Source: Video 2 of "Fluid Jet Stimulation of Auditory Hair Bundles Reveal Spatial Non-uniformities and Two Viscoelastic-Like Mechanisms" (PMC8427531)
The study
The authors stimulate sensory hair bundles of cochlear hair cells in dissected organ of Corti from postnatal day 6-9 Sprague-Dawley rats, using a fluid jet (a pipette driven by a piezoelectric disk), and use high-speed imaging to measure how the whole bundle moves. The tectorial membrane has been removed.

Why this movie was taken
It shows one inner hair cell whose current was also recorded. The cell was stimulated twice; this movie appears to be the second condition, after the jet pipette had been moved further back. It shows the last, largest stimulation. Single panel, transmitted 525 nm LED light, 100x objective, no fluorescent marker. The bright, gently curved line is the hair bundle. The dark outline at the bottom edge is not labelled; it may be the jet pipette. Videos in the study were taken at 10,000 frames per second; playback is 50 fps. About half of the file's 1000 frames are repeats, so exact timing is unsure. No clock or scale bar.

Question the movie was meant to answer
How does each part of the hair bundle move over time during the fluid-jet stimulus?

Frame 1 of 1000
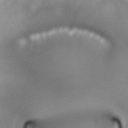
An inner hair cell senses sound with its hair bundle, rows of actin-filled stereocilia graded in height. In hair cells generally, deflection toward the tallest row tightens the tip links that run from each shorter stereocilium to its taller neighbour, opening transduction channels near the shorter one's tip; the opposite deflection slackens the links and closes channels. At postnatal day 6-9 rats do not yet hear, but these cells can already transduce. Inner hair cell bundles are thought to be driven largely by fluid flow, so with the tectorial membrane removed a fluid jet is a reasonable drive. The test is whether all stereocilia move together: if some lag or move less, their channels open at different times and the whole-cell current blurs.

The bundle appears to be at rest, though one frame cannot prove it. Its stereocilia form a shallow, mostly continuous arc, sharp enough to follow along its length. Cohesion may not be uniform: a notch interrupts the arc near its middle, and one spot, probably a stereocilium or small group, stands apart at one end. The probable pipette mouth faces the arc's concave side and is about as wide as the bundle, so the jet should reach most of it, though not necessarily with equal force.

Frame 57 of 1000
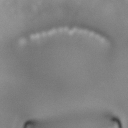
The hair bundle rests for almost all of this stretch, then just begins to deflect in its last recorded step. Its arc, the notch near the middle and the separate spot hold their places within jitter. At frame 57 all of them have shifted slightly toward the convex side while the pipette edge holds still, so the jet has probably just started. If about half the frames are repeats, the resting baseline lasts just under 3 ms, too short to rule out slower drift. A small ring-like particle, lying off the concave side below the end nearest the spot, also stays put through the baseline, so there is little resting flow there. It smears out toward the gap beside the spot as the bundle starts to move.

A still bundle need not be electrically silent. In hair cells generally, resting tip-link tension keeps a fraction of the transduction channels open, and the bundle settles where that tension balances the elastic stiffness of the stereocilia pivots. The notch persists without any drive, so it is probably a standing irregularity in how the stereocilia are aligned. Whether it marks weaker coupling between neighbours can be judged only with larger motion.

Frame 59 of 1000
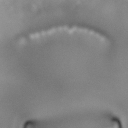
The hair bundle is deflecting quickly: its stereocilia take a larger second step away from the probable pipette, toward the convex side of the arc, while the pipette edge holds still, so this is not whole-field drift. If about half the frames are repeats, the step took only 0.1-0.2 ms. In cochlear hair cells generally, the tallest row lies on the convex side, so this direction would tighten tip links and open channels, though the rows are not resolved here. The particle that rested on the concave side has been swept up to the spot in the same short time, which supports a jet flowing from the pipette side.

The middle and the side away from the separate spot move furthest; the end near the spot has gone only about 60% as far. The spot's own motion cannot be judged here because the particle overlaps it. Stronger flow in some places or uneven stiffness and coupling could explain the difference. The notch is carried along with its shape largely kept, giving no sign yet that the bundle splits there.

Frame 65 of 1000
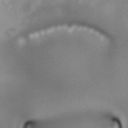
The hair bundle keeps deflecting toward its convex side, and its regions are now diverging. Near the separate spot the motion tails off after the first step of this interval, whereas the half away from the spot keeps advancing and roughly doubles its deflection within about 0.3 ms (if half the frames are repeats). By the end the far half has gone more than twice as far forward as the end near the spot. A push that slows could reflect jet flow levelling off, or pivot and tip-link stiffness beginning to balance fluid drag; the different speeds suggest that drive or stiffness is uneven along the arc. If the tallest row lies on the convex side, transduction channels may be opening sooner in the far half.

The middle and the far side move mainly forward. The end near the spot also shifts outward, and so does the spot. Jet flow fanning out at its edge or a different stereociliary orientation there could explain this. The particle is carried past the spot to beyond the arc within about 0.1 ms and then slows sharply. The notch travels with its neighbours without widening, which still argues against a split there.

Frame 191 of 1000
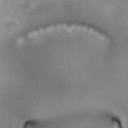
The hair bundle settles into a held deflection by two different routes. The half away from the separate spot overshoots: it runs on until about 1.5-2 ms after the jet began (if half the frames are repeats), to roughly a quarter to a third beyond where it settles, then falls back over the next millisecond or two. The middle overshoots only slightly. The half near the spot shows no overshoot and creeps forward throughout, gaining about half to two-thirds more forward deflection. The stereocilia therefore do not load in step, and channels along the bundle could see different time courses of tip-link tension.

The cause is not shown. As the far half falls back, it and the part beside the middle also shift sideways toward the spot, so the jet may have redistributed across the bundle. Channel closure during fast adaptation can pull a hair bundle back in some hair cells, but it would have to act in one half only. The end near the spot and the spot itself move outward as well as forward; sideways motion should load tip links less than motion toward the tallest row. The gap beside the spot does not clearly widen and the notch keeps its shape, so no split opens there under load.

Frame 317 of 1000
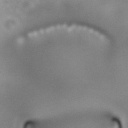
The hair bundle does not hold quite still under the jet: over about 6 ms (if half the frames are repeats) it creeps slightly further toward its convex side. The two ends advance by some 5-8% of their forward deflection and the middle by about 2%; the spot creeps too. Each change is smaller than the eye can follow but clear when frames are averaged, and the pipette edge does not drift with it. The fast differences between regions have given way to this slow common motion.

A fluid jet applies force and leaves position free, so the bundle should drift along the flow if tip-link tension falls. In rat cochlear hair bundles under force steps, inner hair cells creep on average 22% over a longer step, and cutting tip links strongly reduces the creep, which was taken as mechanical relaxation linked to adaptation (PMC6464607). The creep here fits that reading, but a slowly rising jet flow would look the same, and only the recorded current could show whether channels adapt.

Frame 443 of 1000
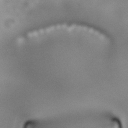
The hair bundle keeps creeping, by about 3% of its forward deflection over another 6 ms (if half the frames are repeats). The middle and both ends of the arc edge forward together, so the slow drift is not confined to one weak spot. The notch and the gap keep their shape.

The deflection has now lasted roughly 19 ms. In mammalian hair cells generally, transduction current adapts with a fast component of around a millisecond or less up to a few milliseconds, and a slower one of tens of milliseconds. A slow forward drift on the second time scale is what gradual slackening of tip-link tension would give under a constant force, with the pivots taking up more of the load. Viscoelastic yielding of the pivots, or a small rise in jet flow, remain possible. The particle beyond the arc also edges further outward but ever more slowly, so flow there is weak or the particle is restrained. The lack of recoil suggests the jet is still pushing.

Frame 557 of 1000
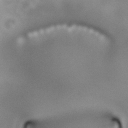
The hair bundle holds and creeps slightly further along the flow for nearly 6 ms (if half the frames are repeats), then begins to recoil in the last recorded step. At frame 557 its stereocilia have already given back roughly 10-20% of their deflection, with the pipette edge nearly still, so the jet force has probably just dropped. The whole push lasted about 25 ms. Over the hold, the arc has crept forward by some 5-10%, long enough for the slower adaptation seen in some hair cells to have begun.

So the elastic load, from stereociliary pivots plus tip links, balances the jet almost but not perfectly. The pivots probably carry enough of this load that a modest fall in tip-link tension moves the bundle only a little. That is a guess, because the jet force is not visible here. The unchanged notch and gap show no progressive loosening between neighbours. Middle, ends and spot all start back in the same step, so the release reaches the whole bundle within about 0.1 ms.

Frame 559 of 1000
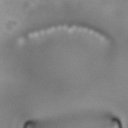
The hair bundle is recoiling fast as the jet force falls. In this step, 0.1-0.2 ms if half the frames are repeats, its stereocilia give back roughly another quarter of their deflection toward the probable pipette, whose edge holds still. Stored elastic energy in the stereociliary pivots and tip links probably drives the return, although reversing flow could help pull.

The middle, the notch, both ends and the separate spot all return by about the same fraction, so no region clearly lags; the spot moves back and inward, undoing part of its earlier outward shift. This uniformity contrasts with the uneven onset. The particle beyond the arc also moves toward the bundle, so fluid motion may contribute. If the tallest row lies on the convex side, tip links are probably slackening and channels closing. The notch keeps its shape, so neighbours are not visibly separating.

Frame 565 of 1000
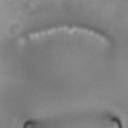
The hair bundle keeps recoiling toward the probable pipette, about as quickly as its middle was first deflected: by the end of this interval, roughly 0.4 ms after release if half the frames are repeats, about 60-70% of the deflection is gone and the motion is slowing. A fast start and slow finish is what stored pivot and tip-link elasticity working against fluid drag would give, though the jet's own switch-off time would shape it similarly.

The return is more even than the push. The middle and the far side move back more in absolute terms because they were deflected further, but every region, including the spot, loses a similar fraction, with the end near the spot only slightly behind. The strong difference in speed between the two halves at onset is therefore not mirrored, which points to uneven drive at the start more than to a fixed difference in stiffness. That is an inference. The notch keeps its shape.

The particle beyond the arc moves further than any stereocilia, toward the bundle. Either fluid is flowing back or a tethered particle is springing back, so the bundle's recoil may not be purely passive.

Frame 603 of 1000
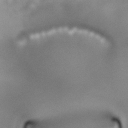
The hair bundle has entered a slow tail of recoil. Over roughly 2 ms (if half the frames are repeats), its stereocilia give back about another fifth of their deflection, far more slowly than in the first steps after release, leaving some 10-20%. The middle, the far side and the end near the separate spot return together; the end near the spot is only slightly behind. The notch keeps its shape, giving no sign of a split.

A slow tail could come from viscoelastic relaxation of the stereociliary pivots and links, or from residual flow as the jet settles. The particle beyond the arc favours some flow or tissue relaxation: it keeps drifting toward the bundle, slowing as it goes, and now lies against the spot. A tethered particle springing back remains possible. The particle's overlap distorts the spot's outline and apparent position, so the spot's own return cannot be read here and its stereocilia need not have rearranged.

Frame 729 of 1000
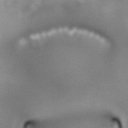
The hair bundle is still finishing its recoil. Over about 6 ms (if half the frames are repeats), the arc slides back from some 12-19% of its held deflection to roughly 5-9%, too slowly to see between neighbouring frames. Such a tail, much slower than the first fall, suggests viscoelastic relaxation of pivots and links, slow retensioning of tip links, or a little residual backflow. The separate spot becomes rounder again once the particle has left it, which supports the reading that the particle's overlap had distorted its outline.

The particle passes through or over the gap between the spot and the end of the arc, then comes to lie under that end on the concave side, close to where it was before the push. Weak backflow could carry it so, and the near-retracing of its path also leaves room for a tether. Any such flow would be gentle, fitting the small remaining deflection of the bundle, though the particle may lie at another depth. Its crossing does not show that the gap widened or that links there broke.

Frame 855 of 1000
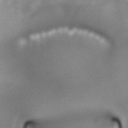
The hair bundle completes its recoil over about another 6 ms (if half the frames are repeats). The arc closes its last few percent of deflection: the middle and the far side are back at rest within about 1%, and the end near the spot within about 5%, where the particle blurs the reading. The separate spot is back too. About 15 ms after release, the slow relaxation of the stereociliary pivots and links, or the residual flow, has therefore almost run out. The cell may still be changing electrically: in hair cells generally, channels that adapted during a push can take milliseconds or longer to regain their resting open probability, with little or no visible movement.

The faint ring on the concave side of the arc's end nearest the spot is most likely the particle that crossed the gap, since it can be followed there. It has faded, probably by changing depth, and hardly travels, so the backflow has probably died away or the particle has lodged. A diffuse brighter smear hugging the same end has been there since the start and could be shorter stereocilia slightly out of focus.

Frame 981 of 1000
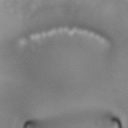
The hair bundle remains at its settled position for roughly another 6 ms (if half the frames are repeats). The arc, the notch, both ends and the separate spot move no more than jitter. About 21 ms after release no further relaxation or spontaneous movement shows, so the stereocilia are probably held by their passive balance of pivot stiffness and tip-link tension, with little or no residual flow. The notch and the gap look unchanged, so the largest push left no visible loosening between neighbours, though damage to individual tip links would not be resolved.

The faint ring beside the end nearest the spot stays put, as a lodged particle or one in still fluid would. Overall, regions differed in the amount, direction and early time course of the push, while the return was nearly uniform; whether that spread transduction-channel timing needs the recorded current.

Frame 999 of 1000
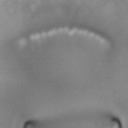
The hair bundle does not move over this last stretch, about 1 ms if half the frames are repeats: its arc, the notch, both ends and the separate spot all stay within jitter. The recording therefore ends about 22 ms after release with the stereocilia still in their passive balance of pivot stiffness and tip-link tension, and it adds no sign of late creep or spontaneous movement. So short an interval cannot exclude slower drift.

The faint ring beside the end nearest the spot also keeps its place, as expected of a particle no longer carried by flow. If regional differences spread the timing of channel opening, the spread should appear in the current mainly at the onset, when the two halves of the bundle followed different courses, and hardly in this settled state.

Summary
An inner hair cell turns bundle motion into current. In hair cells generally, deflection toward the tallest stereocilia tightens tip links and opens transduction channels, while stiffness of the stereociliary pivots and links resists. Times assume half the frames are repeats. The bundle rested for just under 3 ms, then from frame 57 the jet pushed it toward its convex side, probably the opening direction. Much of the motion came within a few tenths of a millisecond, but the two halves then parted: the half away from the spot overshot and fell back within about 2-4 ms of onset, while the half near the spot crept up without overshoot. During the hold, to about 28 ms, the arc crept some 5-10% further forward. Recoil began at frame 557: about two-thirds was gone within 0.4 ms, then a slow tail. About 5-9% of the deflection remained at frame 729 and almost none by 855 (about 43 ms), so the deflection was essentially reversible at this resolution.

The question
The movie answers this largely. All regions start at frame 57 and begin returning at 557. At frame 65 the far half has reached about 80-90% of its final deflection, the middle about 70% and the end near the spot about 50%. The far half then peaks at frames 85-95, roughly a quarter to a third above its level at 191; the middle overshoots slightly and the near half not at all. Settled, the end near the spot has moved about two-thirds as far forward as the far half, with more outward motion. The return is nearly uniform in fraction, slightly slower near the spot. Earlier in vitro work also found that stereocilia within inner hair cell bundles move non-uniformly (PMC8357788). Single stereocilia, shorter rows and channel opening are not resolved, and the current is not shown.

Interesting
1. The overshoot is confined to the far half and has no mirror image at release. As it fades, the bundle shifts toward the spot. A jet that redistributes after onset could explain this; so could local mechanics, such as channel closure pulling back. The spot lies near or just outside one pipette rim, the far end just inside the other. Moderately sure that the overshoot is real, low confidence in its cause. Shifting the pipette sideways should move the pattern if flow causes it.

2. The slow creep during the hold fits relaxation of tip-link tension: in rat cochlear bundles, creep under force steps is strongly reduced when tip links are cut (PMC6464607). A slowly rising jet would look alike. Moderately sure of the creep. Repeating the stimulus after cutting tip links would test it.

3. A particle on the concave side before the push is thrown past the spot in about 0.3 ms, then slows and nearly stops beyond the arc while the bundle stays deflected. After release it drifts back across the gap over about 8 ms. Sustained flow there may be weak, or the particle may be tethered or at another depth; the first would challenge a steady jet. In frame 1 it lies where it does at the end and not where it does from frame 3, so frame 1 may be out of sequence. Low confidence in the flow reading; tracer beads at bundle height would test it.

